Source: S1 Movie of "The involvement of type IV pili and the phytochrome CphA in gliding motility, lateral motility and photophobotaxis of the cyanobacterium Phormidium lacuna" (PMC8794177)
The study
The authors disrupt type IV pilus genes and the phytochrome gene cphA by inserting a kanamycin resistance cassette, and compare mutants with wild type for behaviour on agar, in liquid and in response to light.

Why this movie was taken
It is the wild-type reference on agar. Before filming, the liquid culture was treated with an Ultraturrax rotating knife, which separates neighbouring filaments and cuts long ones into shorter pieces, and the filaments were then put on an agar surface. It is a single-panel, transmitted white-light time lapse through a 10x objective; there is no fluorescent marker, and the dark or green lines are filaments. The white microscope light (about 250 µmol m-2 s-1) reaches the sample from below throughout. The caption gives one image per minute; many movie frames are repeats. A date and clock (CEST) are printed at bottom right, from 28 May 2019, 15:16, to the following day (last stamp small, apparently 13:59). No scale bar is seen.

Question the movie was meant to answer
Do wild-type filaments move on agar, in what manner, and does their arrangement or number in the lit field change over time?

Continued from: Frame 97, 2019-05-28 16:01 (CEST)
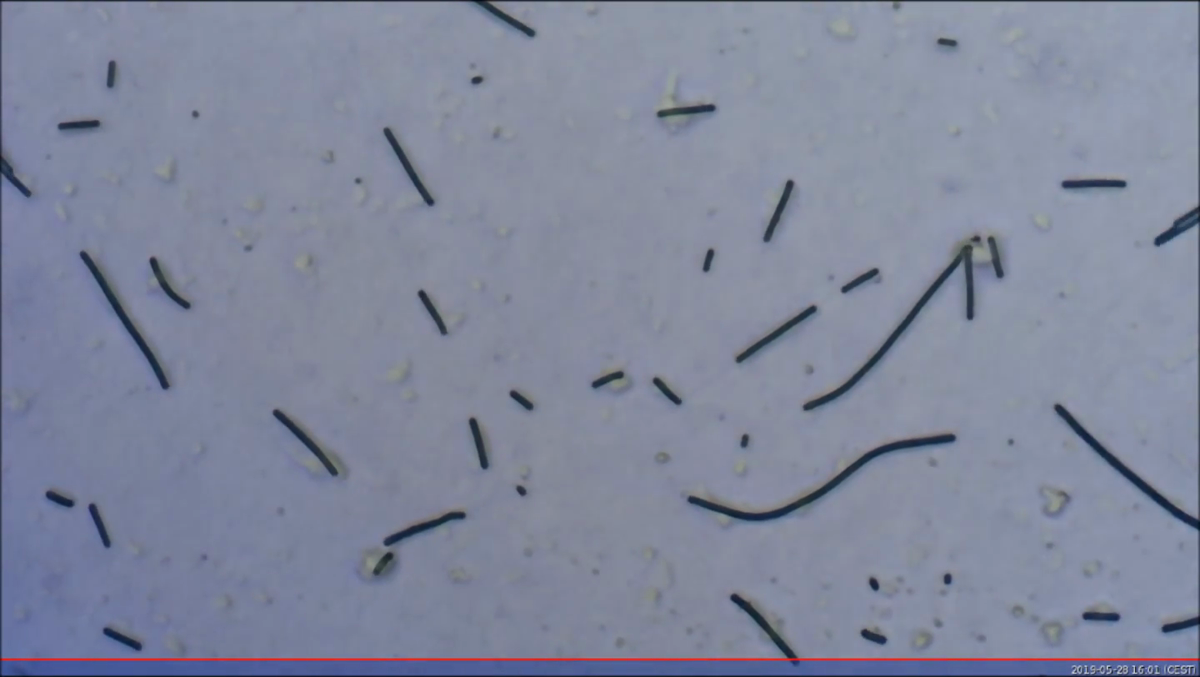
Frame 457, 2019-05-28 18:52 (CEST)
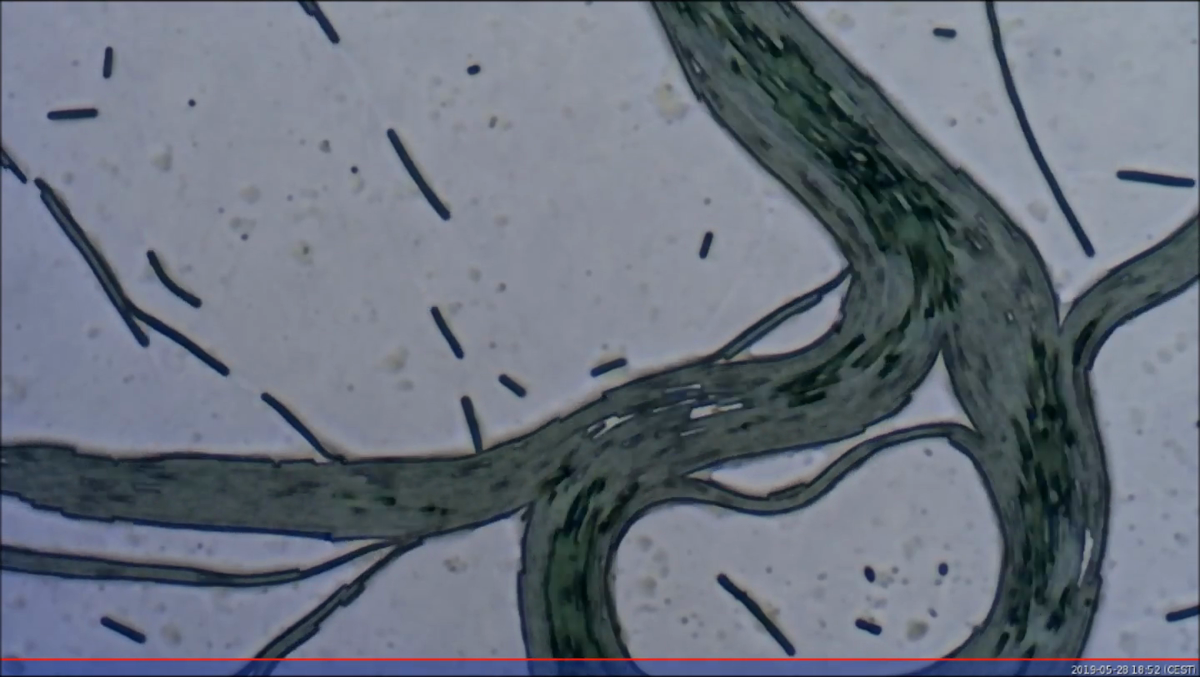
Wild-type filaments now travel collectively. Two trichomes gliding in flank to flank had reached the long one at the debris by 16:08, and the newcomer lay against it. A dense stream of aligned trichomes then entered from above by 16:17 and left through the lower edge by 16:29, overrunning that group; its tapered side branch set out along the line where the debris trichome had lain and reached the left edge by about 16:41. A second stream entered from below by 16:39 and merged with the branch by 16:44, and a third came from the right by 16:53. Covered area rose from about 5% to 35% by 18:52, while isolated rods lengthened by only about a sixth, so this is immigration and the first clear accumulation here.

The routes then largely persisted while the trichomes inside rearranged: gaps opened and closed, and darker, multilayered patches shifted. The trunk paled as it broadened and the left arm widened severalfold, so stacked filaments probably spread into thinner layers as others joined. Shared slime and traction between neighbours probably keep them together; the weak grip seen between single pieces does not extend to crowds.

Many stubs outside the bundles kept their places. Attraction to the lamp, or trapping in light, is plausible, but without a dark control chance arrival remains possible.

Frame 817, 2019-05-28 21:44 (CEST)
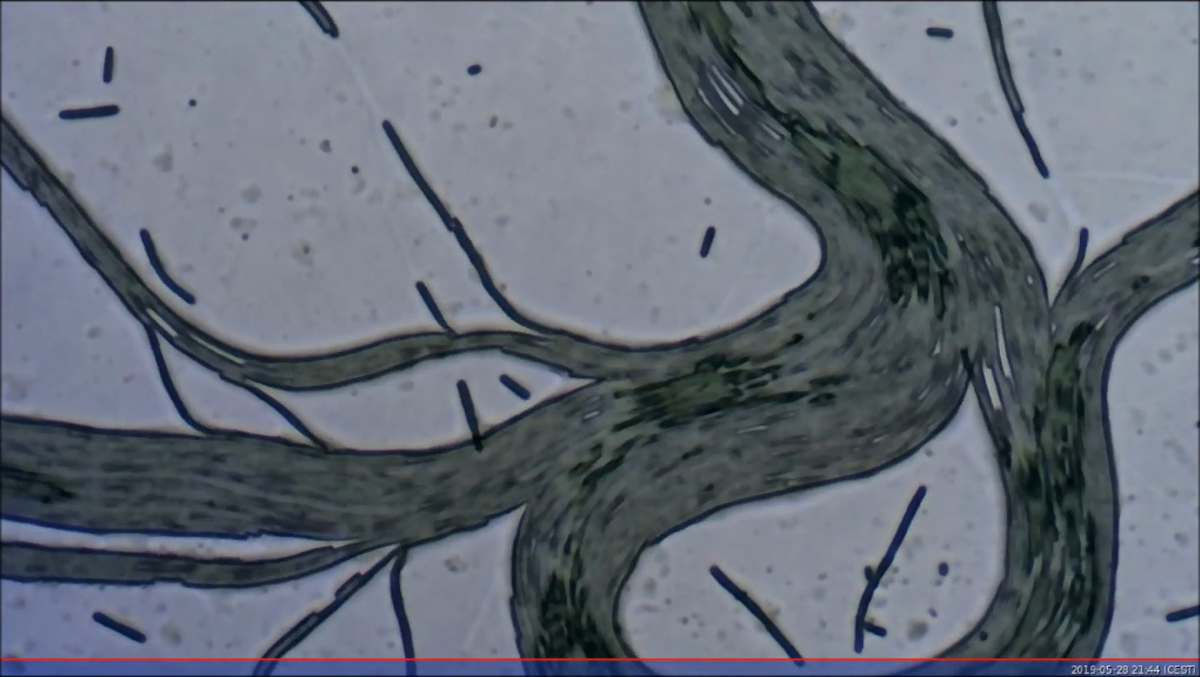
The bundles remodel as dynamic traffic routes: the trunk holds its course while trichomes open and close its side links. The thin loop between the left arm and right trunk thickened, merged into the arm's flank and, after 21:15, lost its link to the trunk. The arm widened markedly near the junction. Growth is now visible too: isolated rods lengthened by 15 to 20% over the interval, a doubling time of roughly 12 hours. Covered area rose by little more than that, from about 35% to 44%, so cell growth may feed the mat as well as recruitment; the rapid local widening and rerouting must be recruitment.

A new bundle left that arm by 20:44 and had met the upper-left bundle by 21:05, absorbing or crossing rods on its way. The upper-left line itself had joined the arm, partly withdrawn, then reconnected, so joining is reversible. The long trichome at upper right similarly linked to the trunk, then retreated, leaving a pale trail to a short remnant. Such trails are probably slime that guides re-use, alongside traction between neighbours.

Several stubs stayed beside this traffic, so bundles recruit mainly what they touch. Accumulation persists, but its dependence on light remains untested.

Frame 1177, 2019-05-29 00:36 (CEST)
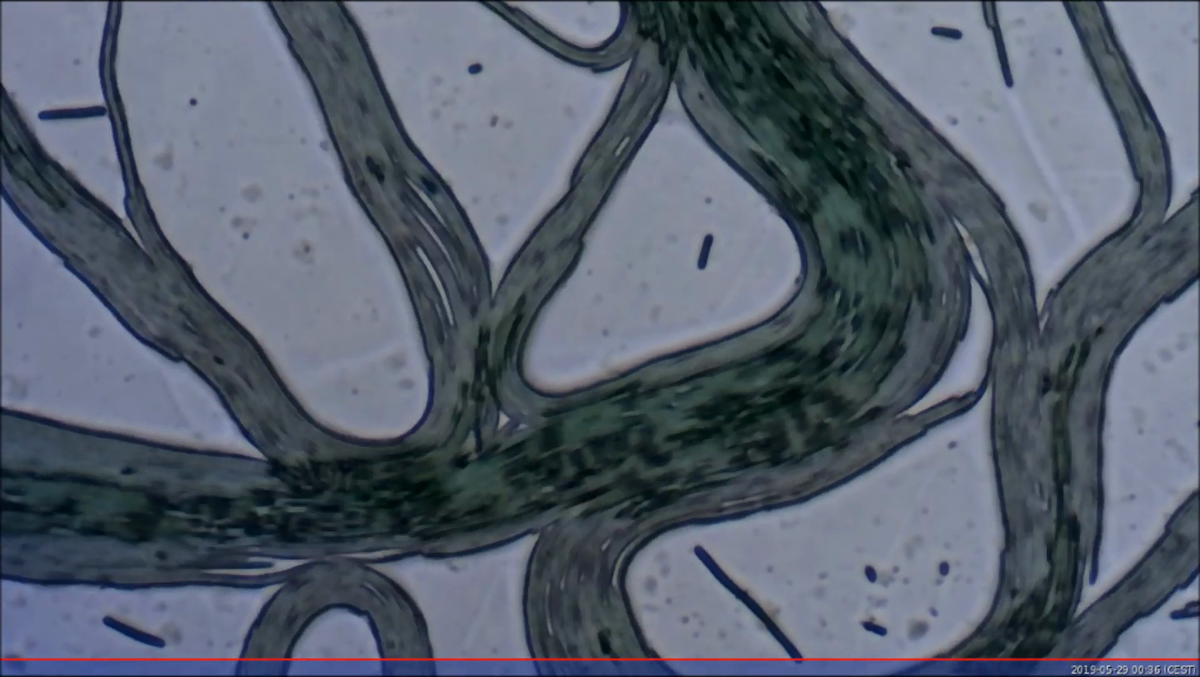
The wild-type trichomes keep gathering in the lit field, and a single trichome pioneers a new route. About 23:24 one trichome left the arm, glided across the open island and reached the upper trunk by 23:29, its tail leaving the arm soon after. Another followed the same line by 23:34, a thin strand spanned the gap by 23:43 and a multi-filament link by 23:48, which then kept widening. Followers probably use slime left on the agar.

Stacking also increased. The trunk paled until about 22:40 as its dark patches shrank, then darkened along nearly its whole course after 23:10. Single filaments and thin side bundles did not darken with it, so overlapping layers explain this better than extra pigment; layering is evidently reversible.

The loop to the trunk lost its bridge by 23:10, while its thin link to the left arm became the main junction. Two strands below joined into an arch along the arm's flank by 23:45; it thickened, thinned to about one filament by 00:07 and thickened again. Several side bundles widened severalfold in the last half hour, far faster than growth, although isolated rods lengthened by more than a tenth. Attraction to the lamp remains plausible but untested.

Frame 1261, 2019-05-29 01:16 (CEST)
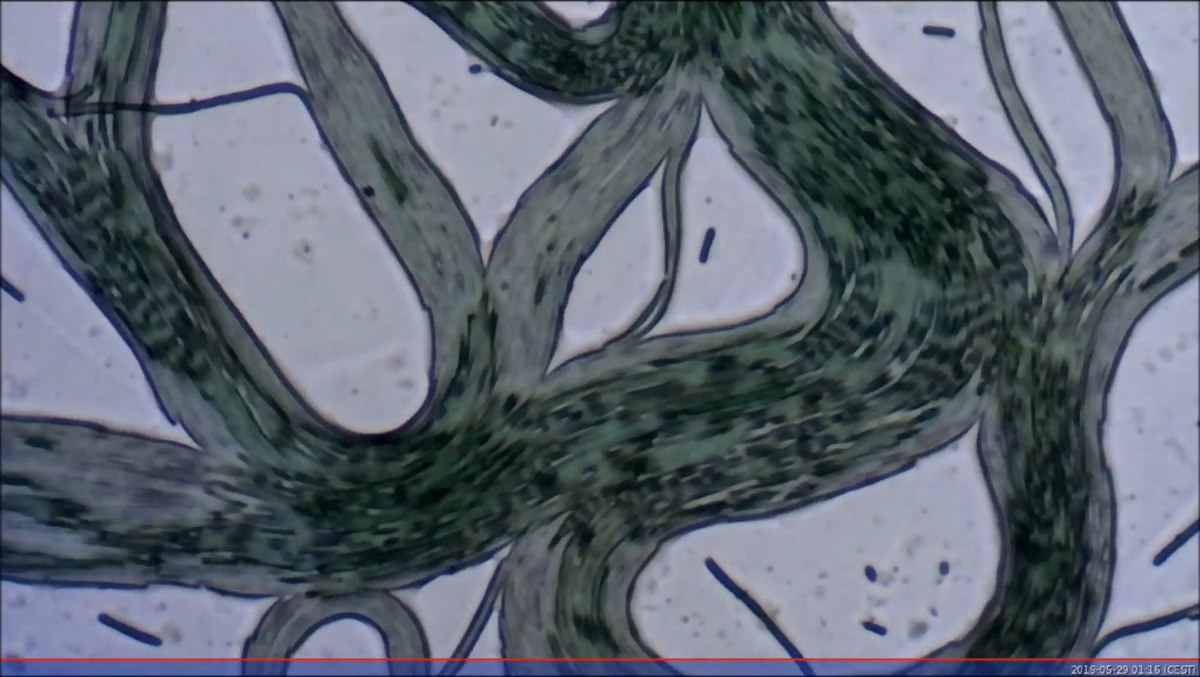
The bundles are filling with stacked trichomes. The trunk and its right neighbour closed most of the gap between them by 00:43. The neighbour then lost most of its central dark strip, but from 00:57 the layering returned and spread through most of its width up to the junction. Layering also moved between routes: the diagonal left bundle darkened as the outer arm paled, and the middle link darkened, then became paler and broader within the last seven minutes. That fits filaments being rerouted or spread flat better than growth or pigment change.

Pioneers opened further routes. A single trichome left the upper junction by 00:57, crossed the open island and joined the trunk's edge by 01:09, and a second strand soon lay along it; probably later filaments follow its slime. The arch thinned to about one filament at 00:43, then regained its width.

The left bundle, broadening from about 01:00, overran an isolated rod without carrying it off, and the rod still lies steeply across the stream. By 01:11 another trichome had emerged along that rod's line into the left island, and by 01:14 it spanned the island and bent into the diagonal bundle. Alignment is therefore not obligatory, and a stationary filament may serve as a guide. Other isolated rods remain.

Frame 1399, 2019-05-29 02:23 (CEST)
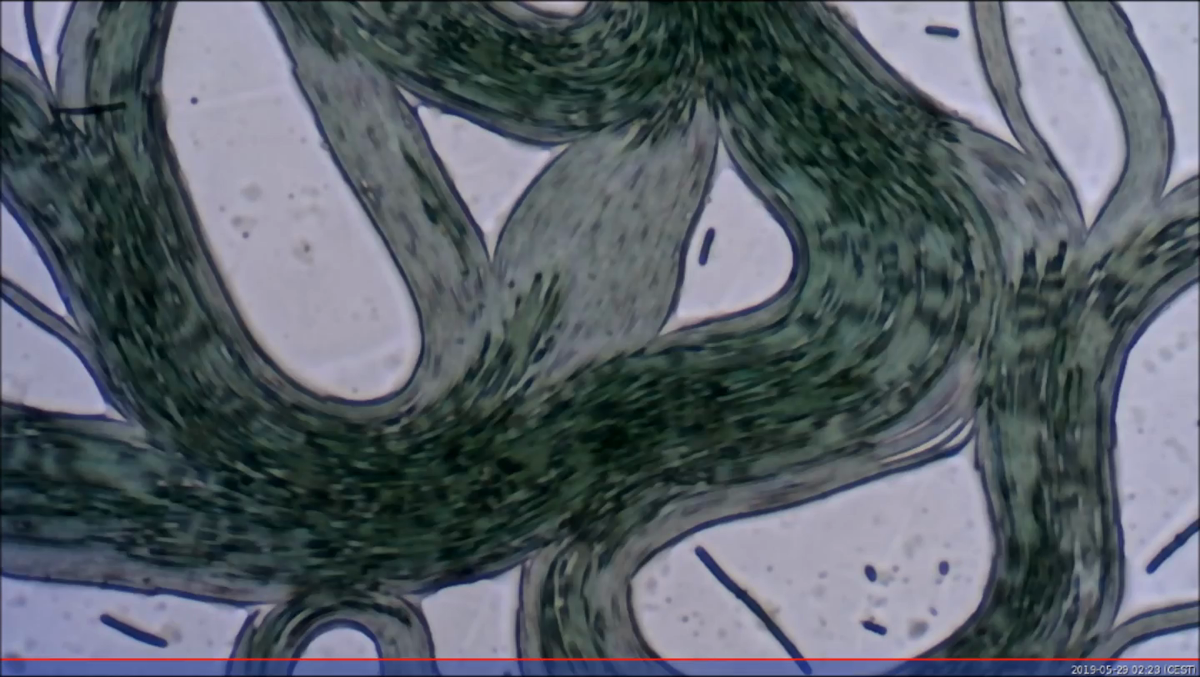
Trichomes are knitting pioneer strands into continuous sheets. The middle link carried a thick streak of stacked filaments at about 01:28, then paled and widened. By 01:50 its trichomes had parted into strands with bare agar between them; by 02:01 most gaps had closed and the strands from the island were absorbed, leaving the link nearly twice its earlier width, though slits still opened at times. Closing lengthwise suggests lateral cohesion, probably slime and contacts between neighbours. The even pallor suggests one layer, over which layered tongues advance and withdraw from either end.

The trichome spanning the left island did not withdraw: it passed on into the diagonal bundle, its tail clearing the arm by 01:18. Others crossed on the same line between 01:55 and 02:05 and again by 02:14, leaving the overrun rod in place and a faint trail on the agar, so probably successive trichomes follow slime. None yet made a lasting bridge.

Strands from the diagonal bundle bridged to the middle link at 01:55 and again by 02:07, but were gone by 02:14. The upper bundle, meanwhile, met the diagonal bundle by broadening along its whole flank, not through that bridge.

The left arms filled with layers, while strands split from the trunk's lower flank.

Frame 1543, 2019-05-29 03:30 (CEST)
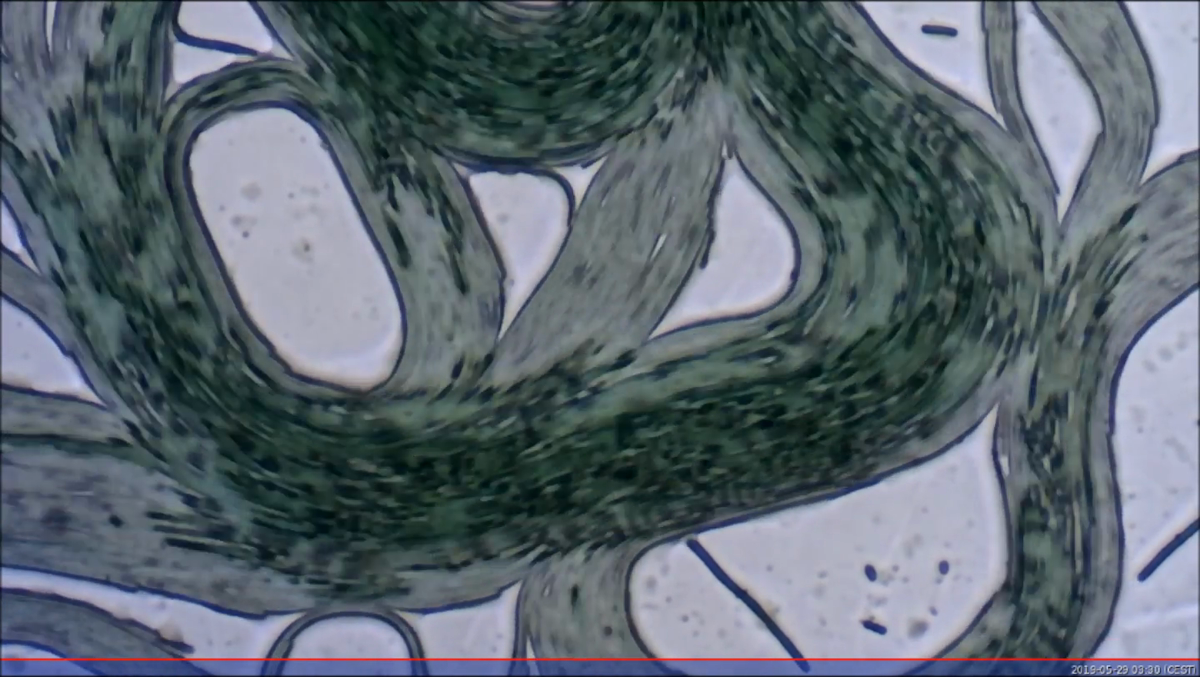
Trichomes turned a line used only for passing crossings into a lasting route. A trichome extended from the left arm into the long island at 02:38, spanned it by 02:40 and passed on, its tail clearing the arm by 02:43. By 02:45 another spanned the gap, and by 02:47 the bridge was several filaments thick. Unlike the earlier crossers, which ran over the arm along the overrun rod, these joined the arm's flank through a bend, so arm traffic could enter; by 03:30 the bridge was a broad arch with stacked filaments. Its corners became smooth curves joining arm and diagonal bundle, probably as followers bent along slime and neighbours. Growth is too slow to explain this. New thin strands now span the gap above the arch and a corner of the adjacent island.

Cohesion remains reversible: the middle link split into strands at 02:44 and closed by 02:55, while the lower-left arm lost layers, regained some, then spread pale and wide.

Some stubs were reached by traffic: the link's edge met the one in the right island, which had stayed put while it lengthened, and an incoming bundle covered the lower-left rod's site. Others remain isolated, so contact still governs recruitment.

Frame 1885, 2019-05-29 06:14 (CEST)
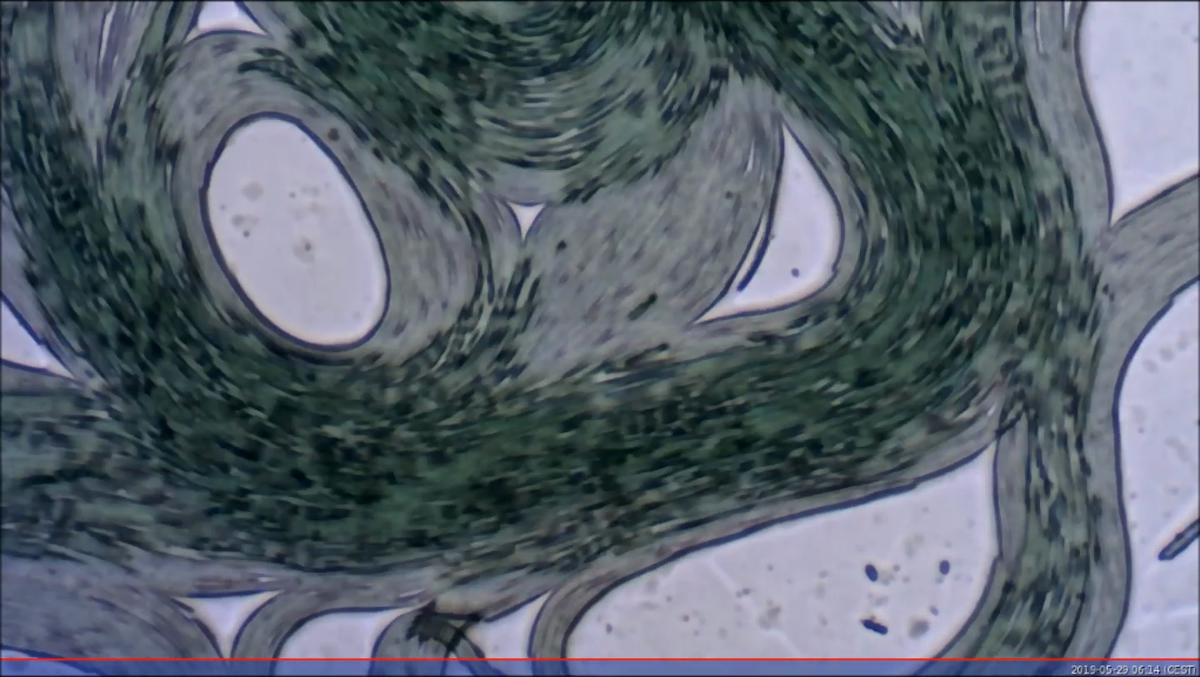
The trichomes are closing the gaps between routes, turning the network into a nearly continuous mat. The diagonal bundle and middle link zipped together from their lower junction, reducing the island between them to a tiny triangle. The trunk widened at upper right, covering the stub there by 03:57, and its side bundle lost its slit between 05:46 and 06:14. The left island shrank and became oval, probably because stiff trichomes follow smooth bends as recruits fill its margin.

Pioneering can fail, which qualifies my earlier idea. Filaments looped into the right island by 04:24 and formed a smooth bend across it until 05:19, but this was gone by 05:46, leaving only a free tip beside the link. The link itself carried layered filaments at 04:51, split into strands, then closed.

The long rod touching the trunk's underside, unmoved until 03:57, was gone by 04:24, probably absorbed; nearby stubs stayed. At the lower margin, several trichomes now cross in a dark tangle.

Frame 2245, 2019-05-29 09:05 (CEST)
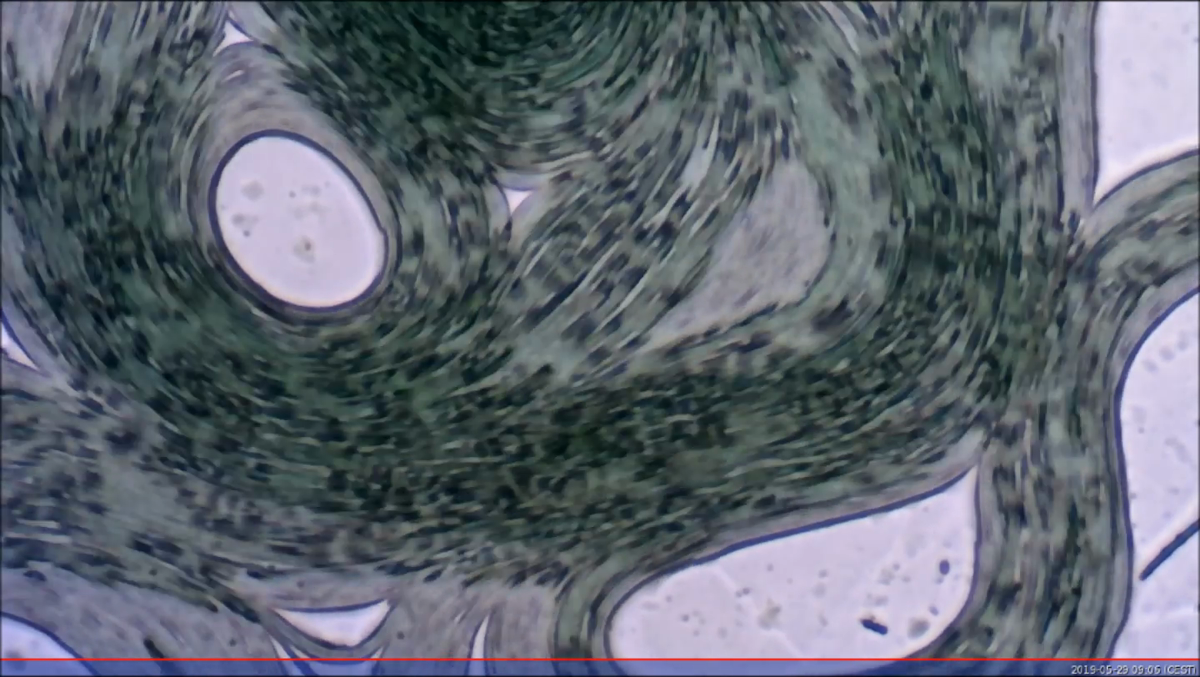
The trichomes continue to close the mat over bare agar, filling it in two steps. Recruits narrowed the right island, and by 07:16 a filament had formed a hairpin across it, so trichomes can bend sharply as well as follow smooth curves. Strands still parted there at about 07:45, but by 07:50 a pale sheet, probably one layer, had sealed it. Layered streaks spread through the middle link from about 07:20, leaving only a pale patch by 09:05. The left oval shrank, and the large lower island narrowed from both sides, so its margins still gain filaments, by recruitment and probably growth.

A single trichome entered that lower island at about 07:00 and had become a multi-filament bundle by 07:11; it thinned by 07:40 and was gone by 07:50, so having followers does not secure a route. One of two neighbouring stubs lay on its path and vanished with it, while the untouched one stayed unchanged. The bundle probably carried it off, suggesting that crowds grip better than single filaments. The lower-margin tangle dispersed by about 06:43, so crossing did not trap those trichomes.

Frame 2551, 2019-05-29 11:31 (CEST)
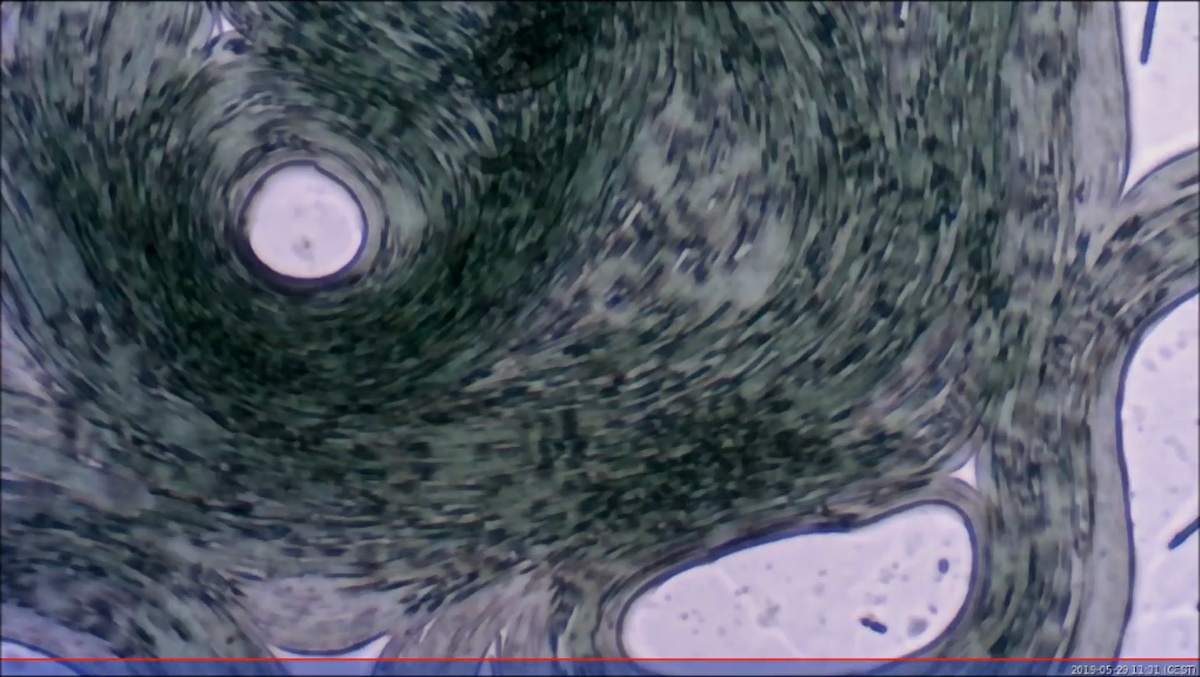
The trichomes are closing the left island by bridging it and then packing recruits along the bridge. A multi-filament bundle had crossed the island by about 09:29, its splayed end lying over the mat beyond. By 09:54 that end had blended in, so filaments can probably pull on neighbours or slime as well as agar. Unlike the lost lower crossing, this bridge broadened; the sliver behind it was sealed by 11:31. The remaining opening, roughly half its original area, is nearly circular and ringed by curved trichomes. Bending stiffness and slime cohesion probably round it, though surface tension in the wet margin could contribute.

Recruits filled the middle link's pale patch by 09:54, but filaments there remain loosely ordered. The tiny triangle closed after 11:07, when strands also cut off the lower island's upper corner. Layers thinned in the upper trunk and thickened around the circular opening, so stacking still moves within the mat. The exposed stub in the lower island stayed put, again favouring contact-dependent recruitment.

